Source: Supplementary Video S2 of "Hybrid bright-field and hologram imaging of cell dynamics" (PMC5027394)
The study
The authors build a microscope that records a bright-field image and an in-line hologram simultaneously, and test it on mouse T-cells interacting with an endothelial layer under flow. T-cell blasts (7-9 µm across) come from DO11.10 mice; the layer is a confluent bEnd.3 monolayer treated with TNF-α for 4 h. Shear stress in the channel is raised gradually to 2 dyne/cm².

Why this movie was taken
To follow T-cells at the endothelial layer with both methods. Nothing is fluorescently labelled. Top: bright-field, focused about 5 µm above the focal plane. Bottom: same area reconstructed from the hologram (532 nm laser) at depth z = 0.142 mm, after subtracting an averaged background, which suppresses things that do not move. A red label marks one T-cell in both panels at the start. Recording was 1 frame per second with a 40x objective; the printed clock runs from 1 to 465 s. No scale bar is visible in the frames supplied.

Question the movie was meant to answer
What does the labelled T-cell do over time, and how does its appearance compare between the two panels?

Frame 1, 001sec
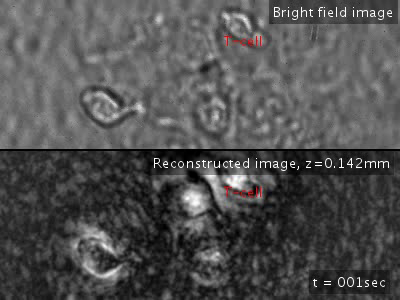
An inflamed vessel wall is being modelled here: a confluent bEnd.3 endothelial layer, activated by four hours of TNF-α, with antigen-experienced T-cell blasts interacting with it under flow. In other work on brain endothelium, T cells arrest when the integrins LFA-1 and VLA-4 bind endothelial ICAM-1 and VCAM-1, then polarise into an actin-rich front and a contractile rear (the uropod) and crawl; some then cross the layer [PMC8121105]. The movie asks which of these steps the labelled T-cell takes, and whether the hologram reports them as bright-field does.

At 1 s, the labelled T-cell lies near the field's edge, with a refractile, somewhat elongated body, so it may already be polarised. A second, unlabelled cell, probably also a T-cell, is clearly asymmetric: a rounded body drawn into a thin stalk with a knob, resembling a uropod or a tether, though one frame cannot show which end leads. A rounder, granular cell nearby has weaker edges and may lie lower, or be part of the endothelium, whose borders are barely visible. The hologram recovers the asymmetric cell's outline. Its bright spot beside the labelled cell has only faint ridges as a bright-field counterpart; it could be a background-subtraction ghost or a thin cell that bright-field barely shows, and one time point cannot tell which. Adhesion and migration remain untested until cells are followed over time.

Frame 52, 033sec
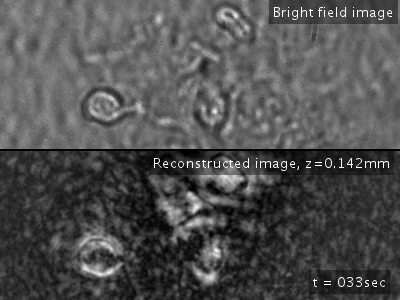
The labelled T-cell is holding on to the endothelium and remodelling its shape. Over 32 s it becomes a narrower, more elongated body but shifts by only a fraction of its length. That fits firm, probably integrin-mediated, arrest with early polarisation; crawling is not yet established.

The neighbouring stalked cell pulls in its far side, passing through a small bulge there, and its body rounds up while the knob stays put. The knob therefore looks like an anchor to the layer. Cortical actomyosin contraction could round the body, and the hologram follows this as an open teardrop closing into a ring.

Between these cells, a third, thin cell is probably starting to crawl. Branching ridges sharpen in bright-field and shift toward the stalked cell by about half a T-cell diameter, and the hologram's bright patch becomes angular and begins to move the same way. A subtraction ghost should stay in place, so this is more likely a flattened cell, seen weakly because it is thin or already under the layer, with the ridges at its rear; an endothelial border being deformed is the alternative. The granular cell also changes outline, so it is not inert background, though its depth remains unknown.

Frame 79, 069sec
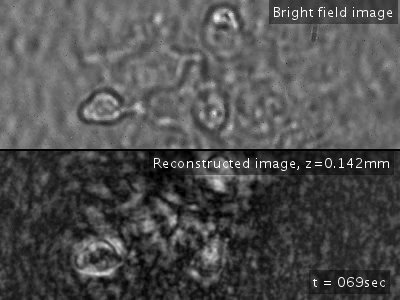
The labelled T-cell is flattening part of its body against the layer while staying attached. From about 37 s a faint, rounded skirt emerges on the side facing the granular cell, and by 57-69 s the elongated refractile body has shortened to a bright cap. The loss of refractility means thinner cytoplasm there: probably actin-driven spreading, or possibly the first part of the cell slipping under the endothelium. In other work under phase contrast, lymphocytes on the surface are scored as bright and those below the layer as dark [PMC5502317], but spreading alone could look the same here. The hologram's broad signal at this cell shrinks to a small spot.

The stalked cell pushes out a blunt point opposite its knob between about 45 and 57 s and keeps it, turning lemon-shaped. With the knob still fixed, this supports a front opposite a rear anchor, though the body has barely advanced.

The branching ridge keeps travelling toward the stalked cell, bending into a hook, and a faint mottled area lies ahead of it. The hologram's fading patch shifts the same way. Both fit a thin cell crawling with the ridge as its trailing edge, probably under the layer since bright-field shows so little of it.

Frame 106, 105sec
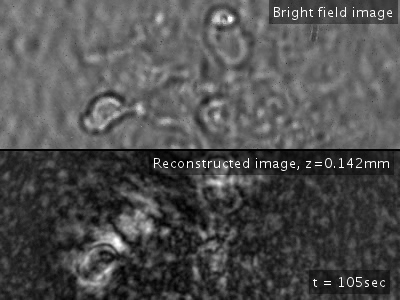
The labelled T-cell is moving most of its body into a thin, low-contrast part, and crossing of the endothelium now looks more likely, though it is not proven. Its refractile cap shrinks steadily while the skirt lengthens toward the granular cell into a distinct oval, joined to the cap at a dark, narrowed waist. A cell squeezing through a narrow gap would look like this, with actin pushing the front beneath the layer and myosin emptying the rear, but flat spreading on top with a raised uropod would look similar. By 105 s the hologram also picks up the thin part, as a faint ring beside the bright cap signal.

The stalked cell re-aims its front: between about 85 and 93 s the blunt point swings sideways, leaving a concave flank, then extends again. The knob stays fixed, so the cell is probing around its anchor, not crawling.

The thin third cell is arriving beside it. Its trailing ridge has now moved nearly two T-cell diameters since the start and becomes low and short, while the mottled area ahead of it and the hologram patch gather next to the stalked cell. The two views move together, which supports one crawling cell, probably beneath the endothelium, over a relaxing endothelial border.

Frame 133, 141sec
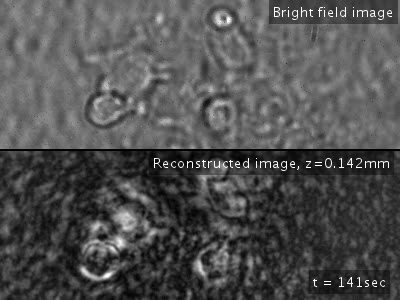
The labelled T-cell keeps shifting its body into the thin part. Its bright cap rounds into a small bead ringed by a dark edge, while the oval stretches slightly further away and fades, with a narrowing neck between them. This fits a contracted rear still above the layer and a front sliding beneath it, so crossing gains support; a flat lamella with a raised uropod is still possible.

The crawling, flattened cell slows beside the stalked cell and becomes readable in bright-field as a faint, broad disc from about 117 s. The forked ridges on its far side are its trailing edge, continuous with the ridge that travelled here, and now drawn out into prongs that look like retraction fibres. It is probably a T-cell beneath the endothelium; the hologram showed its bulk earlier and more clearly.

The stalked cell withdraws its point by about 121 s and rounds up toward its fixed knob, as cortical contraction would do. From about 133 s a small bump appears where it meets the flattened cell, perhaps a new protrusion of either cell.

The granular cell gains a sharper, rounder rim in both panels, making it more likely a T-cell than endothelium.

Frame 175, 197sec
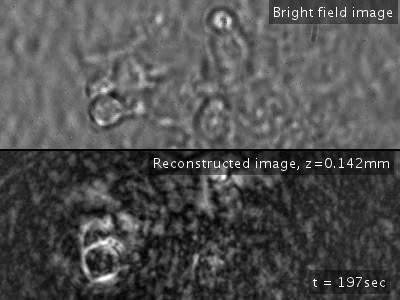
The flattened cell is probably gathering its cytoplasm into a thick lobe beside the stalked cell. The small bump at their contact stays compact until about 157 s, then widens from about 169 s into a granular lobe that becomes steadily more conspicuous, while the flat disc narrows and its hologram patch starts to fade. The hologram shows the lobe as an arch joined to the stalked cell's bright ring. If the disc lies under the endothelium, the lobe is where this cell is coming back up; on top of the layer, it would simply be contracting. The arch leaves open that the lobe belongs to the stalked cell, but that cell only rounds up slightly and its knob still anchors it, so it offers little lost cytoplasm to fill the lobe.

The flattened cell's forked rear keeps edging toward the lobe, as expected if its body is being drawn in there.

The labelled T-cell's bead hardly shrinks, so emptying of its rear has slowed. Its thin part loses its closed far edge in bright-field, though the hologram outlines it until about 185 s. Crossing remains unproven.

The granular cell trades its sharp rim for a longer, textured oval and its hologram ring breaks up, which suggests spreading or a change in depth.

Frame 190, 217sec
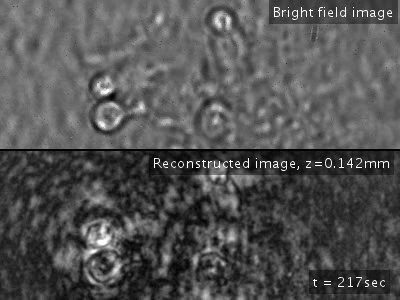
The flattened cell finishes drawing its spread cytoplasm into a compact, rounded body beside the stalked cell. From about 201 s the granular lobe condenses into a bright bead, while the flat body and its forked rear fade and are almost gone by 217 s. The hologram's arch likewise closes into a small ring, then a bright disc. The flat part disappears as the bead grows, and a dark cleft now separates bead from stalked cell, so the two are better read as separate cells. Actomyosin contraction and loss of adhesion could drive the rounding. Because the flat form looked like a cell under the endothelium, a T-cell coming back up through the layer is a good possibility; contraction on top of the layer would look similar, and neither view shows depth.

The stalked cell rounds up and shifts slightly away from the bead, its knob still anchored.

The labelled T-cell keeps its bead, while its thin part narrows and fades, so crossing remains unresolved. The granular cell regains a rounder rim and a hologram arc, suggesting its spreading was reversible.

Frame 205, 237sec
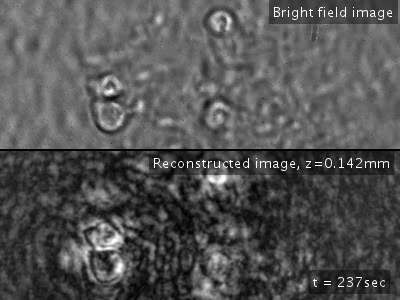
The rounded body beside the stalked cell is spreading again, so its compact state lasted only seconds. From about 225 s it turns from a sphere to an angular, three-cornered shape, and by 237 s it has a thin, low-contrast flange on the side away from the knob. The hologram's disc likewise becomes a polygon. Actin-driven protrusions pulling on a few adhesion sites would give such corners, so this is probably a living, adherent T-cell, not a detaching one.

The stalked cell begins to relax at about 233 s: it loses refractility, flattens where it faces this neighbour and gains a faint broad margin. Its stalk thins, but the knob holds. Mutual contact or spreading could explain this.

The granular cell contracts into a smaller, brighter ring, while its hologram arc gives way to a soft patch, from rounding or a depth change.

The labelled T-cell's thin part keeps fading in both panels, yet its bead does not shrink. Continued emptying should shrink it, so this looks more like a stall or retraction than steady crossing.

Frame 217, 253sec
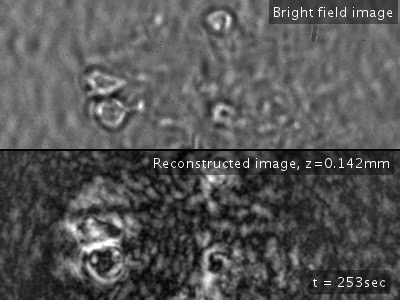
The cell beside the stalked cell has gone from spreading in several directions to polarising along one axis. At 241 s it has flanges on both sides; by 245-249 s it is a wedge, and by 253 s an elongated triangle, tapering toward the knob's side and broad and uneven at the other end. The broad end has edged outward, so it is probably an actin-rich front with the taper as rear, though sustained movement is not yet shown. The hologram's polygon opens into a patchy, hollow streak, as expected for a thinner cell.

The stalked cell stays on its knob and becomes shield-shaped with a faint margin, while its hologram closes into a ring, so its relaxation was limited.

The granular cell's refractile part shrinks to a small hook around a dark centre and starts to shift away from the stalked cell. The hologram shows a similar hook from about 245 s. Shrinking refractility resembles what the labelled cell did when it thinned, so this cell may be spreading flat or starting to pass under the endothelium; contraction alone would not explain the shift.

The labelled T-cell's bead turns angular and its hologram spot dims, suggesting renewed remodelling of what I called a stalled rear; crossing remains unresolved.

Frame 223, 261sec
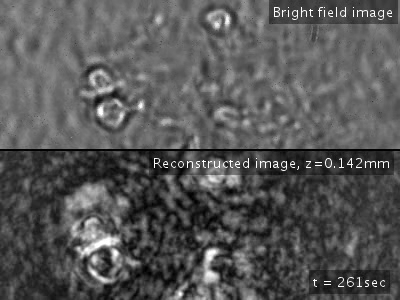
The cell beside the stalked cell abandons the axis it had just set up. Its tapered end pulls in by 257 s, and by 261 s its refractile body is a small ring, leaving a thin, low ridge along the stalked cell. The hologram's streak likewise closes into a ring, so the polarity I described lasted only seconds and did not drive crawling. Actomyosin contraction probably gathered the thick cytoplasm while adhesions held a flat margin. The hologram also brightens in a diffuse patch on its far side, possibly cytoplasm spreading thinly there.

The stalked cell loses its faint margin and rounds up, its knob still fixed.

The granular cell is losing its thick, refractile part and moving away from the place it has held since the start. Its sharp hook fades to a weak, wider oval that lies further from the stalked cell, favouring thinning or passage under the layer over contraction. The bright bar in the hologram stays behind on the vacated place, so it is probably left by subtracting a background in which the cell had long been present, not cytoplasm.

The labelled T-cell's bead persists and widens slightly as its hologram spot broadens, so its rear is not emptying and crossing remains unproven.

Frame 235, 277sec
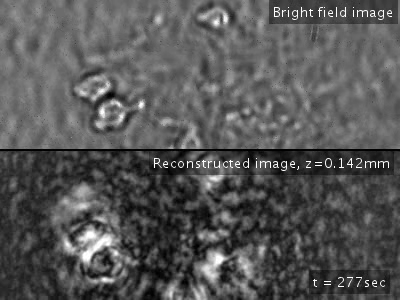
The labelled T-cell puts out a new protrusion from the part I had read as its rear. Its rounded bead becomes angular by about 265-269 s, then draws into a point toward the stalked cell's side by 277 s, roughly across the axis of the earlier thin part. A passive rear being emptied should not do this. The bead is probably the main body, repolarising through new actin assembly, which weakens the crossing reading. The hologram shows only a narrowing spot.

The granular cell, by contrast, probably completes a passage under the endothelium. Its last refractile part dwindles to a dot by 277 s, while faint texture appears beyond it, away from the stalked cell, and the hologram shows a dark-centred patch there. The brighter hologram patch on the cell's old place does not follow and is probably subtraction residue. Flat spreading on top would look similar.

The stalked cell's neighbour refills its thin ridge by about 269 s and becomes a lozenge pointing away from the knob, as the hologram's diffuse patch fades: recovered cytoplasm, re-extended in a new direction. The stalked cell, its knob fixed, starts a small bulge opposite it by 277 s.

A tapered, forked margin extends further into view at the field's edge, probably another T-cell spreading or crawling in.

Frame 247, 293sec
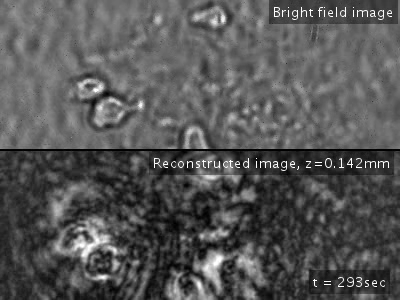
The labelled T-cell is extending the protrusion it began at about 265 s and may be starting to move its body behind it. The tip reaches further toward the stalked cell's side by 293 s, and the opposite end shifts slightly the same way, while the knob and nearby spot barely move. Actin assembly at the tip with rear contraction would do this, further supporting a repolarised main body over an emptying rear. The advance is a small fraction of a cell length, so sustained crawling is unproven.

The stalked cell's neighbour again gathers its refractile cytoplasm, shrinking from lozenge to small ring by 289-293 s. The hologram's diffuse patch becomes a broad arc on its far side, probably the edge of a thin, spread part, as at 261 s.

The stalked cell absorbs its bulge and tapers smoothly into its stalk, the knob still fixed.

The newcomer's forked margin becomes a smooth, blunt dome by 285 s, with a hologram ring, without advancing further: probably a thick T-cell end. The granular cell stays flattened.

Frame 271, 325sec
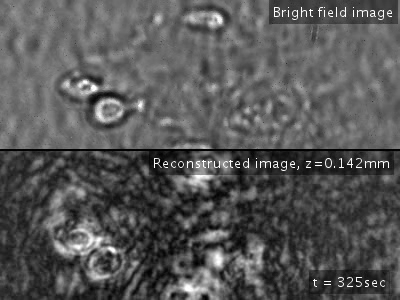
The stalked cell's neighbour turns its repeated shape changes into a short displacement, probably by polarised actin assembly. From about 301 s it sends a low-contrast lobe away from the knob's side; by 325 s refractile cytoplasm has filled it, giving a lozenge whose trailing end has also moved that way by a fraction of a cell length. Its earlier polarities collapsed, so persistence is unproven. The hologram shows a displaced ring while its outer arc breaks into patches.

The labelled T-cell keeps advancing its tip toward the stalked cell's side, and its rear follows by less. Its teardrop becomes a blunt rod of nearly even thickness by about 309 s, so body cytoplasm is flowing into the protrusion; slow crawling now fits better than crossing. The hologram, partly covered by its caption, shows only a broad spot.

The stalked cell rounds into a near-perfect ring, its knob still anchored. The newcomer's dome collapses quickly between 301 and 317 s, briefly leaving a small bead, then a low, broad edge: a retracted protrusion. The granular cell stays flat.

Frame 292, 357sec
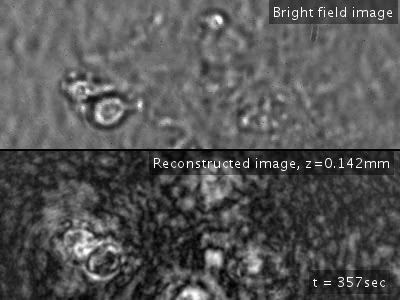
The labelled T-cell withdraws the protrusion it had been extending and shifts its body back into a thin part, as it did between about 37 and 105 s. Its rod tapers from about 333 s as the advancing end pulls in, becomes a comma by 349 s and leaves a small bead at the opposite end by 357 s. A faint, granular area now extends from the bead toward the granular cell, and the hologram's patch broadens the same way. My slow-crawling reading therefore looks premature: the cell probably alternates between probing and flat spreading. A renewed attempt to slip under the endothelium would look similar, so crossing remains open.

The stalked cell's neighbour loses its lozenge, first to a ring with a thin ridge along the stalked cell, then to an irregular, many-cornered body spreading around that cell's flank. It keeps its new position but not its polarity. The stalked cell stays anchored by its knob.

The newcomer raises a small bead at about 333-341 s, then flattens into thin, curved ridges. The granular cell draws in the edge nearest the stalked cell, so its textured area shrinks and its hologram patch becomes more compact: a thin cell retracting its rear, probably crawling away beneath the layer.

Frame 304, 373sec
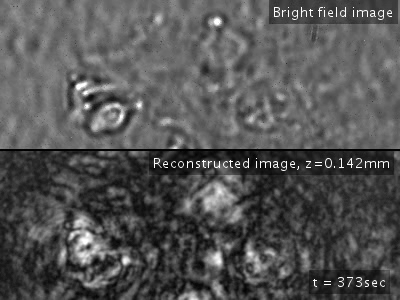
The labelled T-cell has put most of its visible area back into a thin, spread part while keeping one small thick remnant. Its bead shrinks and rounds up, and the granular area beside it resolves from about 361 s into a faint, closed polygonal outline, much like the oval of 105-141 s. Actin-driven spreading with a contracted uropod would explain this, as would renewed insertion beneath the endothelium. The repeat shows that the state is reversible, so it does not prove crossing. The hologram reports the thin part as a broad, angular patch.

The stalked cell bulges opposite its knob from about 365 s and becomes egg-shaped. Its stalk fades but the knob holds, and the hologram now shows the knob as a bright spot while the body's ring breaks up.

Its neighbour loses its thick, many-cornered body to thin, parallel ridges along that flank, probably a flattened, folded margin. The newcomer gathers a ridge into a small bead by 365 s. The granular cell regains a faint rounded outline in both panels, now more than one cell diameter from the place it occupied until about 240 s. It has therefore not detached from the layer; it is a thin cell crawling on or, more likely, under it.

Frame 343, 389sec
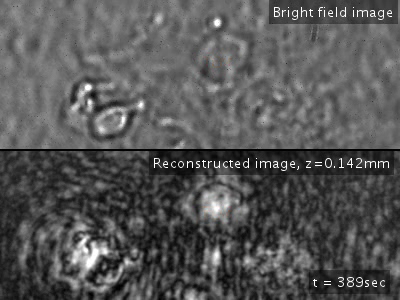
The labelled T-cell is now probably completing its passage under the endothelium: the authors stamp "TEM", for transendothelial migration, on its thin part at 385 s. Its bead has shrunk to a tiny dot, probably the last uropod tip, while the polygonal outline rounds into a faint oval by 389 s and the hologram's angular patch condenses into a disc with a bright centre. My preference for reversible flat spreading on top therefore looks too cautious; the earlier oval may have been a failed attempt. Still, this low-contrast view does not show depth directly, and the dot persists.

The stalked cell pulls in its bulge and rounds up, its stalk visible again and its knob fixed. Its neighbour gathers the parallel ridges into a compact, hooked body, probably by contraction. The granular cell loses its outline to scattered texture in both panels, and that texture spreads further from the stalked cell, so the cell is probably crawling faster under the layer, with its shape broken up because it is thin. The newcomer's bead thins to a streak and nearly disappears.

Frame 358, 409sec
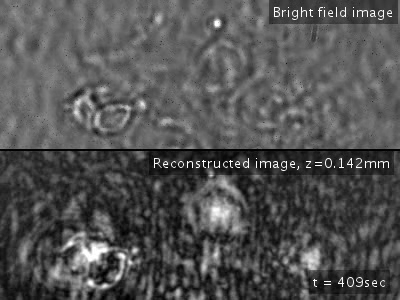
The labelled T-cell is moving its thin, spread body away from the small refractile dot it left behind, consistent with late transmigration. The oval shifts slightly away from the dot and becomes a fainter dome narrowing toward it, while the hologram's bright centre moves the same way under a tapering halo. Actin-driven spreading beneath the endothelium, still tethered by a uropod remnant, would explain this. The dot itself neither moves nor shrinks, so either the tail is not yet released or it is a fragment left on top; depth remains unseen.

The granular cell is crawling quickly away from the other cells, probably beneath the endothelium. Its hologram signal changes from scattered speckle to a compact spot at the leading side from about 397 s, as the speckle behind it fades, and its moving bright-field texture shifts the same way; together they advance by most of a cell diameter in 20 s. The spot may be the thicker cell body catching up with a thin front.

The stalked cell draws its body toward the fixed knob, shortening the stalk, and becomes flatter and more angular by 409 s. Its neighbour opens from a compact hook into a thin-rimmed loop, another brief respreading after contraction.

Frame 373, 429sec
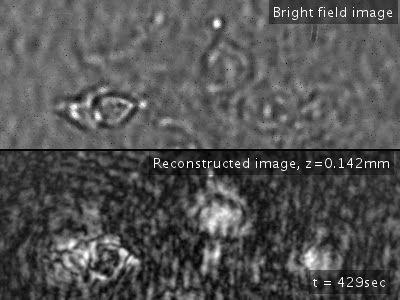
The labelled T-cell stays in its late-transmigration state, with a spread body probably beneath the endothelium and a remnant it has still not released. The refractile dot neither moves nor shrinks, while the faint body shifts slightly further from it and a dark line still runs between them, favouring a tethered uropod over a loose fragment. The hologram's bright centre broadens, so the body is probably still spreading, though depth remains unseen.

The stalked cell and its neighbour line up along one axis, mostly between 413 and 421 s. The stalked cell changes from a four-sided body to an almond pointing at its fixed knob, while the neighbour turns its loop into a tapered point facing away. Tension between the knob and the neighbour's new adhesions could align them. Such coordination suggests mechanical coupling; two lobes of one cell would look alike in these frames, but the neighbour first approached the stalked cell as a separate flat body, so two touching cells are more likely. The hologram's bright junction breaks into patches.

The granular cell slows, and its compact hologram spot widens, suggesting further spreading or a depth change.

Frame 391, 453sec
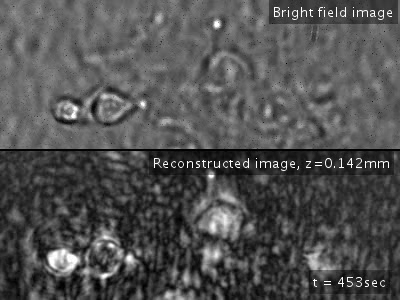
The stalked cell's neighbour swings from extension to contraction, reaching a compact state much like that at 217 s. Its tapered point narrows into a tail by 441 s, thickens and blunts by 449 s, then rounds into a bead by 453 s, while the hologram's patches merge into a bright disc. Actomyosin contraction probably gathers the cytoplasm faster than new adhesions can hold it. The stalked cell rounds on this side into a teardrop, its knob still fixed, as if tension between them eased. A gap with only thin ridges now separates them, favouring two cells over two lobes, though a thin bridge is not excluded.

The labelled T-cell pulls the near edge of its faint body further from its dot. That edge becomes a smooth dome by 441 s, matched by a hologram arc, and the connecting line weakens. The tail is probably thinning towards release, but the dot stays and depth remains unseen.

The granular cell's hologram spot shrinks and dims as curved ridges appear on its far side, suggesting a flattening, shifting margin.

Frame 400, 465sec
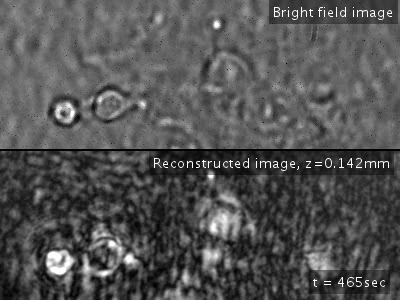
The stalked cell's neighbour completes its contraction into a near-sphere, drawing away from the stalked cell. Its oval body is round by 461 s and a compact, dark-rimmed ring by 465 s, while the ridges in the gap shrink to a small nub and the hologram's disc becomes a bright ring. Cortical actomyosin tension with loss of adhesion probably explains this. The widening gap further favours two separate cells, and earlier roundings reversed, so this need not be detachment. The stalked cell also rounds up, so its stalk stands out more sharply, but the knob still holds.

The labelled T-cell scarcely changes: its faint dome and refractile dot stay in place, while the hologram's arc weakens around a persistent bright centre. The movie therefore ends with its body spread, probably beneath the endothelium, and a remnant not visibly withdrawn. Bright-field best shows that remnant and the cell's thin outline; the hologram shows the low-contrast body more strongly. Neither view here proves depth, so transmigration rests partly on the authors' label.

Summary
T-cells hold on to an inflamed endothelium, probably through integrins, and repeatedly remodel their shape, probably by actin protrusion and myosin contraction. The labelled cell stays attached from 1 s. From about 37 to 141 s it moves cytoplasm into a thin, low-contrast part and leaves a refractile bead. That part fades by about 240 s while the bead persists, then the bead re-extends (265-325 s) and withdraws. From about 345 s the cell thins again; the authors stamp "TEM" at 385 s, and by 465 s a faint, domed body lies apart from a tiny refractile dot. It has probably passed beneath the endothelium.

Two other cells probably also spend time beneath the layer. A thin cell crawls about two cell diameters from beside the labelled cell to the stalked cell (1-117 s), then gathers into a rounded body there by 217 s; that neighbour alternates between spread and compact states until 465 s. The granular cell stays in place until about 240 s, loses its refractile part by about 277 s and travels away as thin texture. The stalked cell changes shape around a fixed knob throughout. The endothelial layer itself remains barely visible.

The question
The movie answers this partly. The labelled T-cell arrests, thins, repolarises, then thins again into a faint body with a residual dot (1, 197, 277, 373 and 465 s). This fits an abortive first attempt followed by transmigration, but neither view shows depth, so crossing rests partly on the authors, who stamp "TEM" and describe a T-cell underneath the layer.

The comparison is clearer. Bright-field resolves the refractile bead, dot and fine outlines, but the thinned body nearly vanishes. The hologram shows that body as a bright patch at 373 s and as a disc with an arc at 465 s, with less shape detail. Its caption hides part of the cell early on and most of the dot later. Background subtraction also leaves a false bright patch where the granular cell had been (from about 257 s), so a hologram signal that does not move needs checking against bright-field.

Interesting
1. The labelled cell thins twice. The first episode could be a failed crossing, or spreading on top. In other work, T cells crawling on brain endothelium repeatedly push protrusions into it and withdraw them [PMC8121105]. I am moderately sure of the reversal, less of its meaning. Confocal z-stacks with labelled T-cell membrane and VE-cadherin would test it.

2. The dot hardly moves while the body shifts away by about half a cell diameter (389-465 s). It may be an unreleased uropod tip or a shed membrane fragment; a dark connecting line, later weaker, favours the tip. I am unsure. A membrane dye with longer imaging, or photobleaching to test continuity, would decide.

3. Traffic across this layer may run both ways. The thin cell seems to come up beside the stalked cell (141-217 s), while the granular cell seems to go down and then moves about three cell diameters (about 245-445 s) in both panels. I am fairly sure of both displacements, because bright-field and hologram agree, but not of the depth. Sparse T-cell labelling with depth-resolved tracking would test it; blocking LFA-1 or α4 integrins after crossing would show which adhesions the crawling uses.

